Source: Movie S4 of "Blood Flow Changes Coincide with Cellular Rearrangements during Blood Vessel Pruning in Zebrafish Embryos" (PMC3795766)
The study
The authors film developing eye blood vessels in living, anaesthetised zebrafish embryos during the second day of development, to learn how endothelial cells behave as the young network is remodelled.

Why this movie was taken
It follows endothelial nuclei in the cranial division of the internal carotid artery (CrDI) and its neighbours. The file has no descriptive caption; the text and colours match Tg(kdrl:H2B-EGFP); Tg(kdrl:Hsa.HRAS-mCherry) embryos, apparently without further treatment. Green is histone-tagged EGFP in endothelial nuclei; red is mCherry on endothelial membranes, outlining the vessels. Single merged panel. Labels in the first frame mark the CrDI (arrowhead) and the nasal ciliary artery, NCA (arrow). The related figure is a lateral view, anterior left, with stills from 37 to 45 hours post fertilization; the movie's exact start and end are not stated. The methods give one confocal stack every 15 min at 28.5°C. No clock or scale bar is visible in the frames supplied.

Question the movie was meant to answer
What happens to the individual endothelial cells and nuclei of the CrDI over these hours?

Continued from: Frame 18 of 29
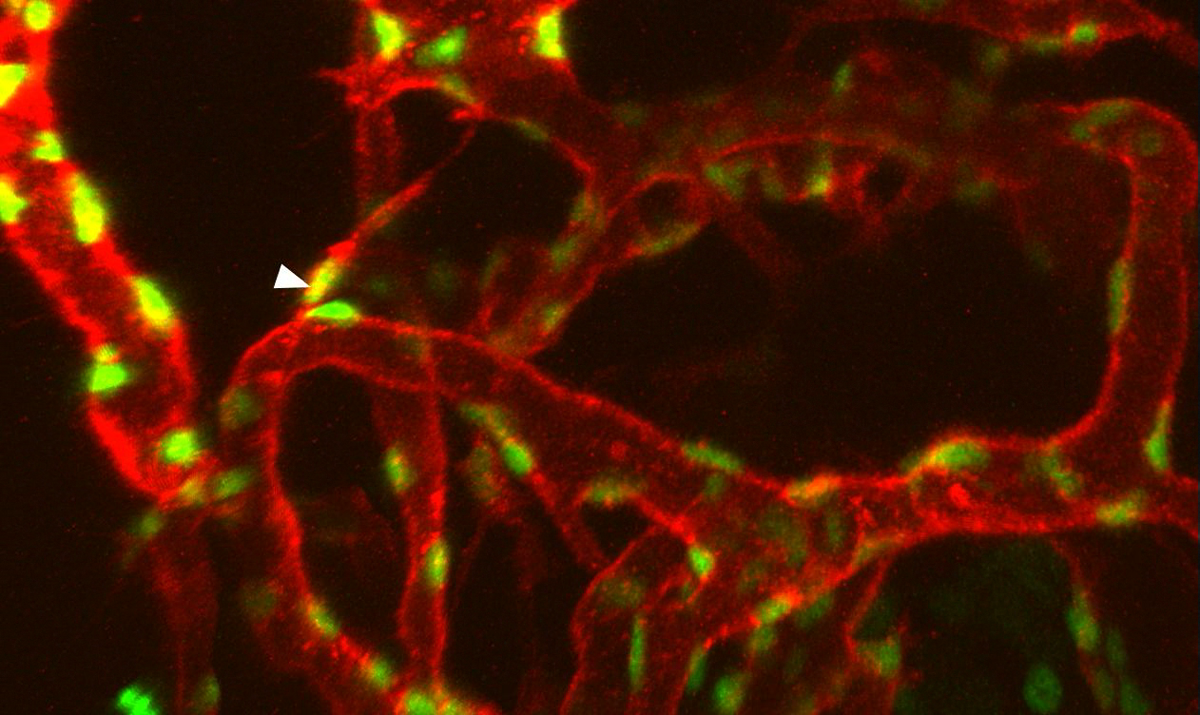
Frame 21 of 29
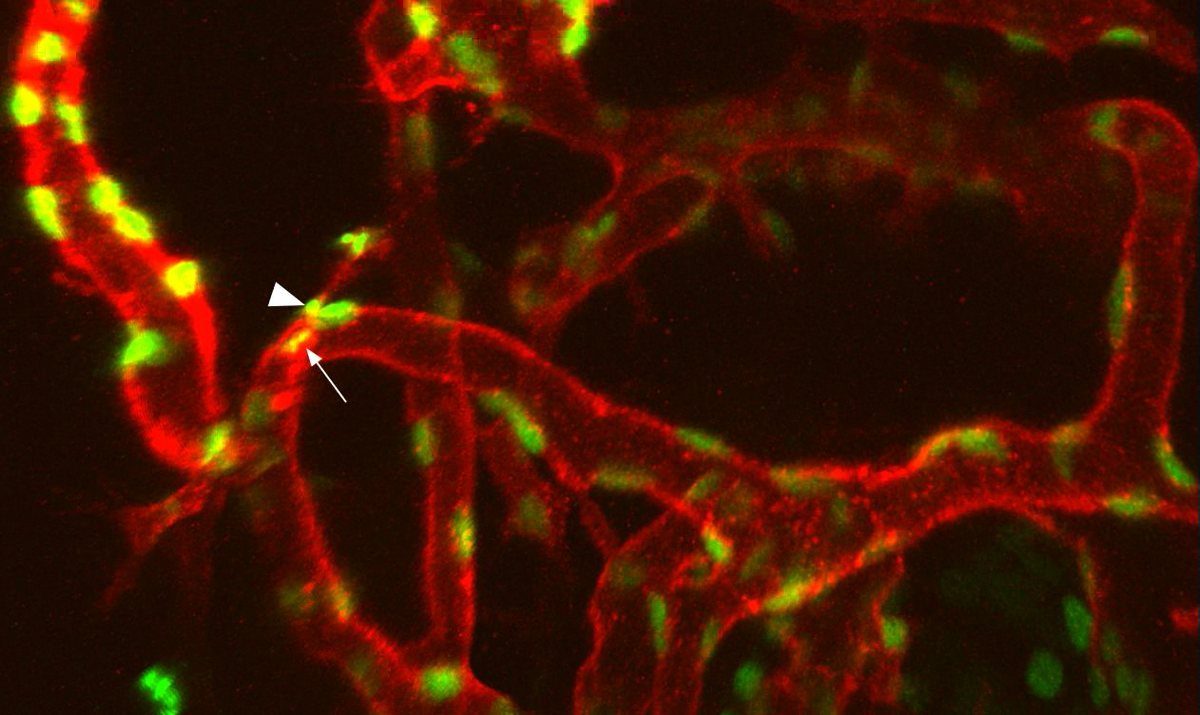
The CrDI has now severed from the broad vessel. Its thread still spans the gap one frame before this, then within about 15 min the part on the NCA side recoils into a short stalk, leaving a dotted tail at the old attachment. Such a snap suggests that the last membrane link was under tension.

Cell death now looks likely as the link breaks. Before the break, the marked nucleus slid down to the foot and stretched into the wall beside the compact NCA nucleus. Its signal is now in two bodies: a small round one at the foot and another just inside the vessel, newly marked by the authors' arrow, next to a large membrane-bright mass. Squeezing could still explain linked lobes, but separate irregular pieces make nuclear fragmentation plausible.

A bright, lobed chromatin clump also sits at the stalk tip, where only a dim speck was visible in the preceding frames. Chromatin signal at the foot does not fall when it appears, so it may be a second dying nucleus or a brought-in fragment rather than a piece of the marked one, although the brightest nuclei are saturated. The deeper tube beside the stalk stays intact, with its own dim nucleus, so it is not the source in any obvious way.

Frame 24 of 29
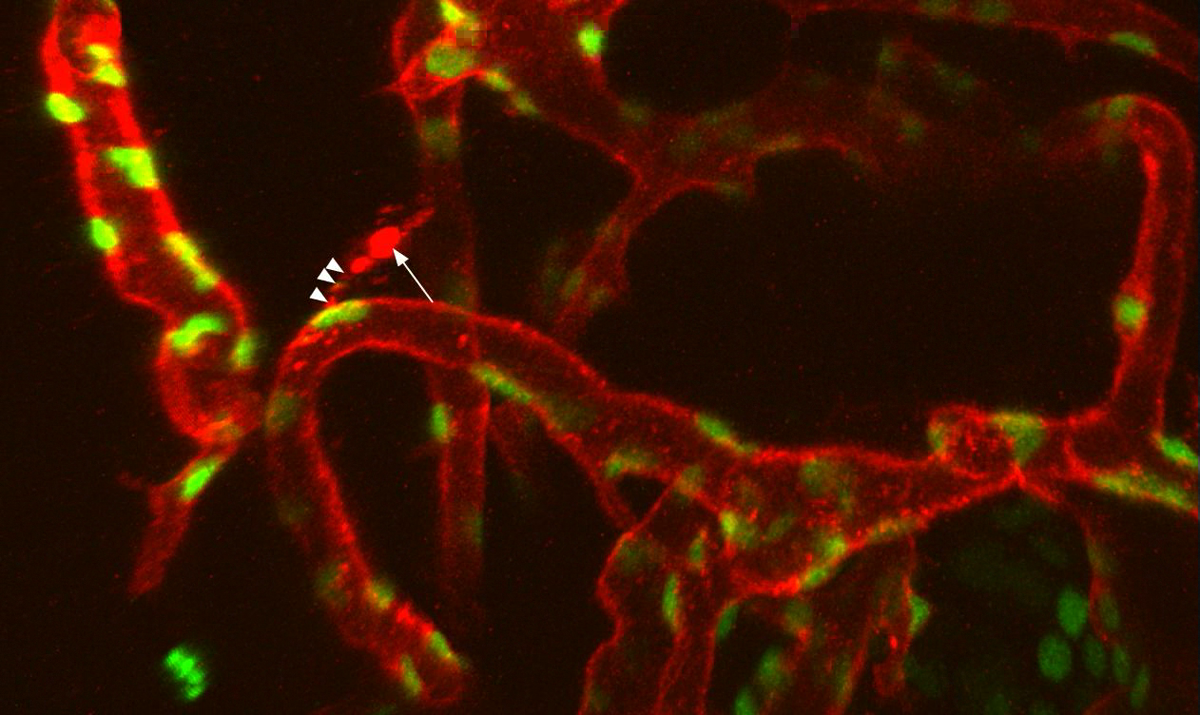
The last CrDI endothelial cell or cells break up, most likely by apoptosis. The lobed chromatin clump at the stalk tip disappears within about a frame as the stalk fades to a dotted thread. The remnant then splits into a row of separate membrane particles, now marked by arrowheads, one or two faintly carrying H2B-EGFP. At the foot, the marked nucleus breaks into small chromatin specks beside the membrane-bright mass inside the vessel; the mass then disperses, and total H2B-EGFP there falls by nearly half in about 30 min, down to roughly one nucleus. Loss of a whole nucleus's chromatin with membrane blebs suits a cell shedding apoptotic bodies, as described in other pruned zebrafish vessels (PMC6031709), better than an intact nucleus crawling away.

A large, membrane-bright body without a visible nucleus appears abruptly beside the fragments. It could be pooled cell remains or a phagocyte that has taken up labelled debris; no phagocyte marker distinguishes them.

Beneath, the NCA wall stays continuous with one smooth, elongated nucleus, most likely the one that slid in along the NCA. The NCA thus seems to seal where the branch was lost. The deeper tube still crosses behind, undisturbed.

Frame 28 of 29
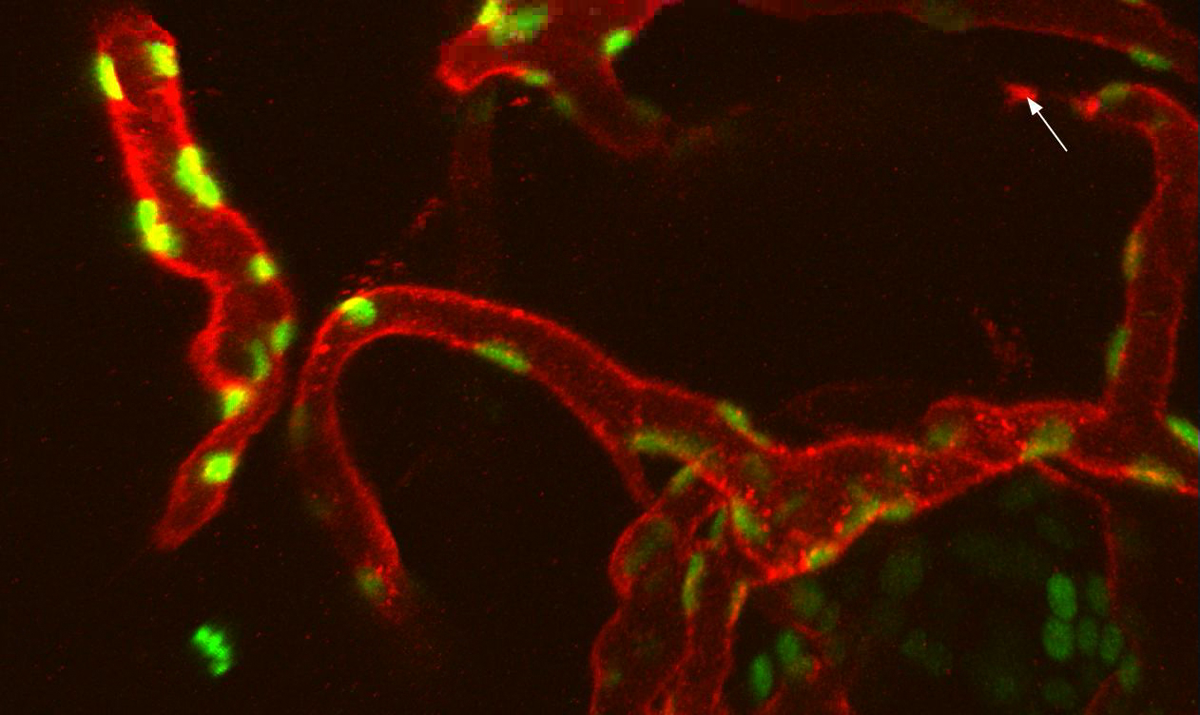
A motile phagocyte, most likely a macrophage, seems to be carrying off part of the dead CrDI cell. The membrane-bright body marked by the authors' arrow leaves the fragments and crosses five to six NCA widths in about 15 min, about four more in the next, then slows near a distant vessel. That is too far and too directed for drifting debris, assuming the arrow follows the same cell. The carrier is itself unlabelled, so only its mCherry cargo is visible. The cargo splits into two pieces and dims, perhaps through digestion, though depth could contribute. Similar specks lie beside that distant vessel before the cargo arrives, so other debris or another phagocyte may be there too.

Clearance is incomplete: the larger fragments vanish with the phagocyte, while small, scattered membrane specks remain along the old CrDI path without a recognisable nucleus.

The NCA stays smooth-walled and open-looking at the lost junction, its single intact nucleus shortening from elongated to rounder. On the broad vessel, the old CrDI attachment is already a smooth wall. The spiky corner that also rounds off is the root of the deeper tube, which itself fades from view, probably as the embryo turns or drifts in depth.

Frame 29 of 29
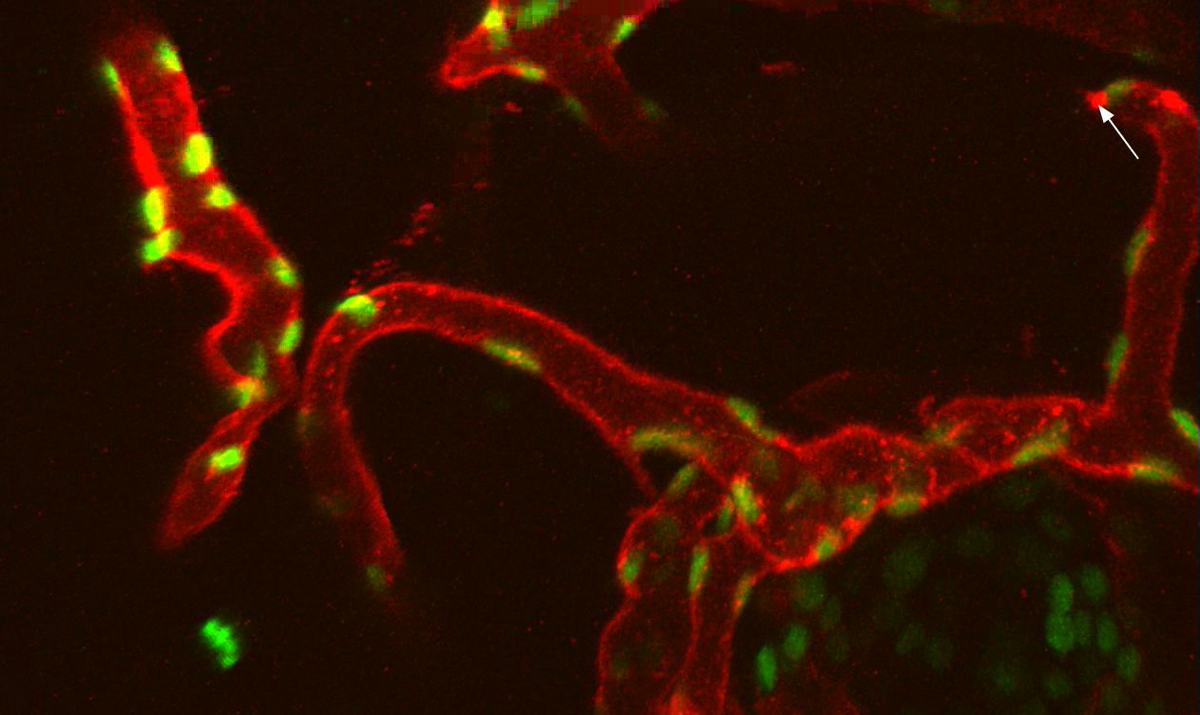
The phagocyte carrying part of the dead CrDI cell has probably reached the distant vessel. The piece that lay short of it is gone, and the arrow now marks membrane-bright material on the vessel bend, in nearly the same place as the second piece one frame earlier. The two may have merged there with their unlabelled carrier, but the first could equally have been digested or changed depth while the other stayed put. Bright granules also dot the vessel wall just beyond. I cannot tell whether the carrier is outside or inside the vessel.

The lost connection does not reform. Small membrane specks still line the old CrDI path, so clearance is unfinished, while the NCA nucleus stays intact in a continuous wall and the broad vessel keeps a smooth edge where the CrDI was attached. In a neighbouring vessel, two touching nuclei move apart without a mitotic figure, suggesting ordinary migration continues.

Overall, CrDI cells shifted and the lumen collapsed before the link broke; around the break at least one remaining cell probably died, and some of its remains were probably engulfed. One nucleus is left at the old junction, most likely an NCA cell's own. How many cells died remains unresolved.

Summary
Endothelial cells remodel this network by changing lumen, junctions and position, then removing a connection. Times assume 15 min per frame from frame 1. The CrDI segment begins as a continuous, probably open tube between a broad vessel and the NCA junction, beyond which another limb continues. Its nuclei shift toward both ends within about 1.25 h, and its calibre falls most steeply at about 1–1.5 h. By about 2 h a marked nucleus lies on the limb beyond the junction; by 3 h it has returned. By about 2.5 h the remaining lumen looks like an isolated pocket, which shrinks as the link to the broad vessel thins. That link breaks at about 5 h and the remnant recoils toward the NCA. Chromatin is already in pieces then, and membrane particles by 5.5–5.75 h indicate probable apoptosis. A likely phagocyte carries fragments away from about 6 h. The NCA stays continuous throughout. Falling flow could drive this selection, but flow is not visible here. In the paper's other movies, blood cells appear in the NCA while the CrDI still carries them and then become sparse in the CrDI before it parts; after NCA ablation the CrDI persists.

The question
The movie answers partly. CrDI nuclei first redistribute: one or two move onto the broad vessel (frames 1–6), and one passes the junction, then returns (frames 6–13). A nucleus from the NCA slides in beneath it (frames 13–18). As the link breaks, chromatin is lobed or split at two sites, the foot and the stalk tip (frame 21). The clump vanishes in a frame, and chromatin at the foot falls by nearly half to about one nucleus (frames 21–24), so the marked cell probably dies and the NCA nucleus remains. The clump may be a second death, but saturation and overlap leave the number open. Migration and death both contribute. In larval brain, about 15% of pruning events were accompanied by endothelial apoptosis (PMC6031709), whereas gut-plexus pruning showed none (PMC4401649). No division of a CrDI cell was clearly seen.

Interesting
1. The marked nucleus leaves and re-enters the CrDI (frames 9–13) with similar chromatin signal throughout. One cell may span both vessels, so nuclear position need not show commitment. Moderate confidence. Photoconvert single nuclei and label junctions with VE-cadherin.

2. A deeper vessel beside the CrDI joins the broad vessel (about frame 6), widens into a tube passing behind the CrDI (frames 17–20) and outlasts it. It may offer the broad vessel another route as the CrDI collapses. Separate depth is fairly likely; any role is a guess. Check the confocal slices and microangiography, then ablate it early and see whether the CrDI persists.

3. A probable macrophage moves labelled debris to a distant vessel (frames 24–29), while specks remain. It may merely clear remains, since the break came before visible engulfment; in larval brain, microglia engulf dead endothelial cells but pruning does not need them (PMC6031709). Carrier fairly likely; its identity and final position are uncertain. Combine an mpeg1 reporter with a caspase-3 sensor, then deplete macrophages and compare break timing and debris.

